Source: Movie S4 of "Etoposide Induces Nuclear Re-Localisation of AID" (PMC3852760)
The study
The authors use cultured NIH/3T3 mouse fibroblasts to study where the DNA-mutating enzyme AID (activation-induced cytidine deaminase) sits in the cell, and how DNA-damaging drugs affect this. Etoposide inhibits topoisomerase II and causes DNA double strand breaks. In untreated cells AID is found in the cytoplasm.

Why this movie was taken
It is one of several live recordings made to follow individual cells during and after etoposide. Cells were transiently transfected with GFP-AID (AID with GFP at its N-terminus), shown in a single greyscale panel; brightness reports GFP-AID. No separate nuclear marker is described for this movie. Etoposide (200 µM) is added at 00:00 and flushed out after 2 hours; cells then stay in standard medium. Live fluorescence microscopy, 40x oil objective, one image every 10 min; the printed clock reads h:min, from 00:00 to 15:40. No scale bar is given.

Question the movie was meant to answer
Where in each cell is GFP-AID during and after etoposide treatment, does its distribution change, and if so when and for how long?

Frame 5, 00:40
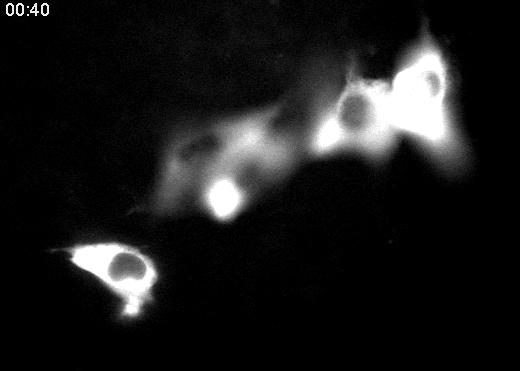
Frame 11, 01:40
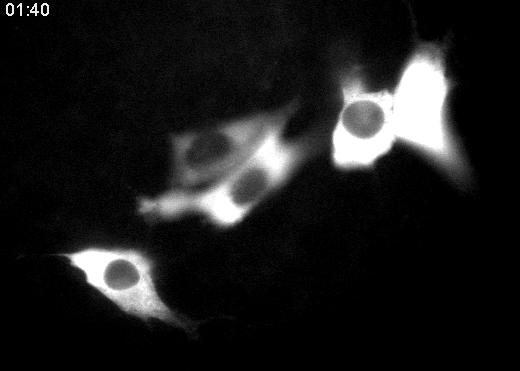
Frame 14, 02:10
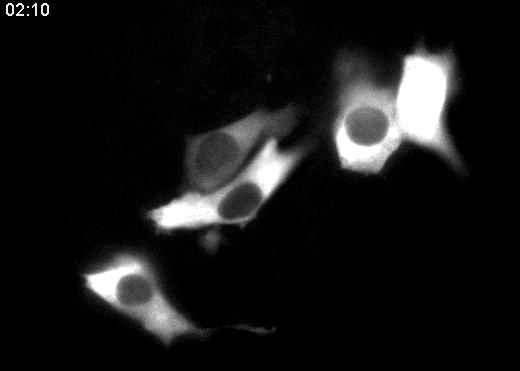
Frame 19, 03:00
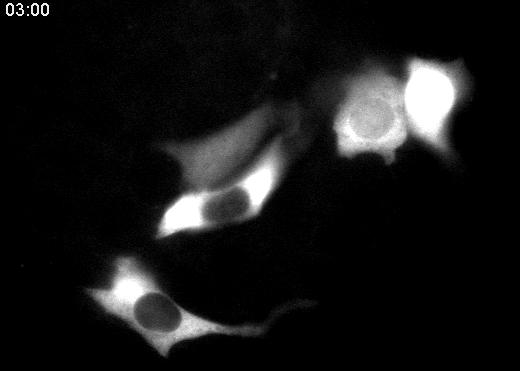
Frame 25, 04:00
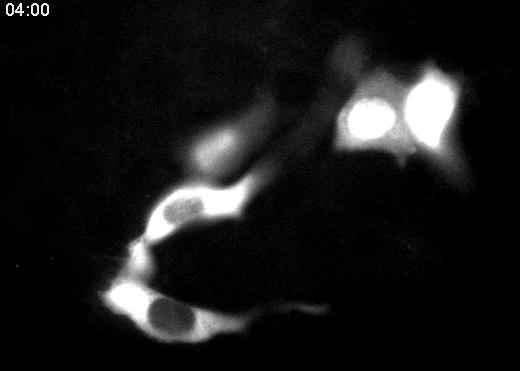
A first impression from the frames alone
Two separated cells begin nuclear entry almost together, just after medium exchange. Seen: both nuclei are distinct at 02:10; by 02:40 the dim middle cell's nucleus can hardly be told from its cytoplasm and the other's has paled strongly, while the isolated and brighter middle nuclei stay dark. Inference: a delayed damage response would be expected to scatter in time between cells, so this near-synchrony raises a confound: the wash itself (fresh serum, temperature, flow or removal of the drug) may trigger the shift in primed cells. With two cells, chance is possible.

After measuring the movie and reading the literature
Near-synchronous nuclear entry is real, its trigger untested
Two separate cells start moving a DNA-editing enzyme into their nuclei within about half an hour of each other around the time the drug is washed out, but 2 of 9 responding cells started well before the wash, so the wash is not required, and whether it hastens the others cannot be tested here.

The test that would settle the cause, moving, omitting or mocking the wash, is absent from these movies. What follows separates what is seen from that.

When fibroblasts are damaged with etoposide, some move the enzyme AID into the nucleus. The first reader saw two separated cells begin almost together near the two-hour wash. Both (2 of 2) do. The touching cell's nucleus starts to rise 16-24 minutes after the wash and matches its cytoplasm at about 03:00-03:10; the dim cell's starts between 4 minutes before and 14 minutes after, depending on the measure, and matches at about 02:50-03:00. The middle and isolated nuclei stay dark at the same focus, so the refocus at 02:00 cannot explain the entry, although it blurs the exact start.

Is the wash the trigger? It is not required. Of nine responding cells in five movies, 2 begin clearly earlier, S1 and the brightest cell here (the latter softened by focus and saturation), and 1, the middle cell, begins 74 minutes later. The authors' montage of S1 shows filling while the drug is present. The paper's own timing is broad: nuclear signal exceeds cytoplasmic on average 69 minutes after withdrawal, with a standard deviation of 73, in 16 cells. From that spread, the closest two of three responders fall within 20 minutes in 40% of draws, so one close pair picked after looking means little.

One measurement goes the other way. Six of the nine onsets lie between 10 minutes before and 30 minutes after the wash, more than the broad spread predicts; six in a 40-minute window has a probability of about 0.005. I discount it: the window was chosen after looking, the authors selected the movies, two of the six touch, some tracks are rough, and the refocus pulls fitted onsets toward the wash. Several of the six are also at or before 02:00. It still leaves a partial, accelerating effect possible, and the fixed-cell curve also climbs after withdrawal.

The likeliest reading is that cells follow their own delay after damage and the wash falls in the middle of it. The paper links entry to late G2 through phospho-H3 and cyclin B1; that is not visible in this movie. Under continuous etoposide, G2 cells of another type still take up cyclin B1, so drug-induced nuclear accumulation can proceed without an exchange.

Verdict: the observation holds; the wash is not necessary; whether it hastens entry is untested. Timing after withdrawal, and a near-synchronous pair, are already in the source paper.

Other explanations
1. The wash speeds or releases entry in primed cells. For: 6 of 9 onsets within -10 to +30 min; fixed-cell rise follows withdrawal. Against: 2 of 9 begin earlier, 1 of 9 much later, and several of the six fitted onsets are at or before 02:00. About 20% as a partial accelerator in some cells; under 3% as the required trigger.
2. Focus artefact at the exchange. A jump is present at 02:00, but filling continues for over an hour to clear nuclear excess, and the middle nucleus stays at 39-45 until 02:50. About 2% for the entry itself; it does blur onset timing and may create part of the onset cluster.
3. Shared cell-cycle stage or sister cells. Not excluded for S3's touching pair or here; lineage is not visible. About 3%, untested.

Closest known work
PMC3852760 (source, opened) is nearest: same cells and shift, with timing after withdrawal reported as 69 +/- 73 min and a near-synchronous pair in Fig 2B. Left as new: only the untested question of whether the exchange hastens entry.
PMC6411215 (passages read): AID pulses of about 30 min in about 10% of unperturbed cells, asynchronous and not tied to culture changes; no etoposide wash, no stable retention.
PMC5418196 (passages read): cyclin B1 enters G2 nuclei under continuous etoposide without a wash; different protein and cells.
PMC4914351 (abstract only): DNA damage and PARP promote nuclear AID; no wash timing in the abstract.
Searches for a medium-exchange effect found nothing.

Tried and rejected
My earlier statement that the dim cell probably starts before the wash is withdrawn: fits give -4 to +14 min depending on the measure. My earlier view that onsets show no relation to the wash is also narrowed, since 6 of 9 lie near it. Refocus as the whole effect: rejected, middle nucleus as same-frame control. Fixed discs for the dim cell's cytoplasm fell outside the cell at 02:10-02:30, so radial rim profiles replaced them. Low-left rim near 02:10 is thin and unreliable. S5 ring ratio starts at 0.79 through blur; only its trend is used. S1-S3 discs are hand-placed, some off-cell or clipped; bootstrap ranges do not include that error.

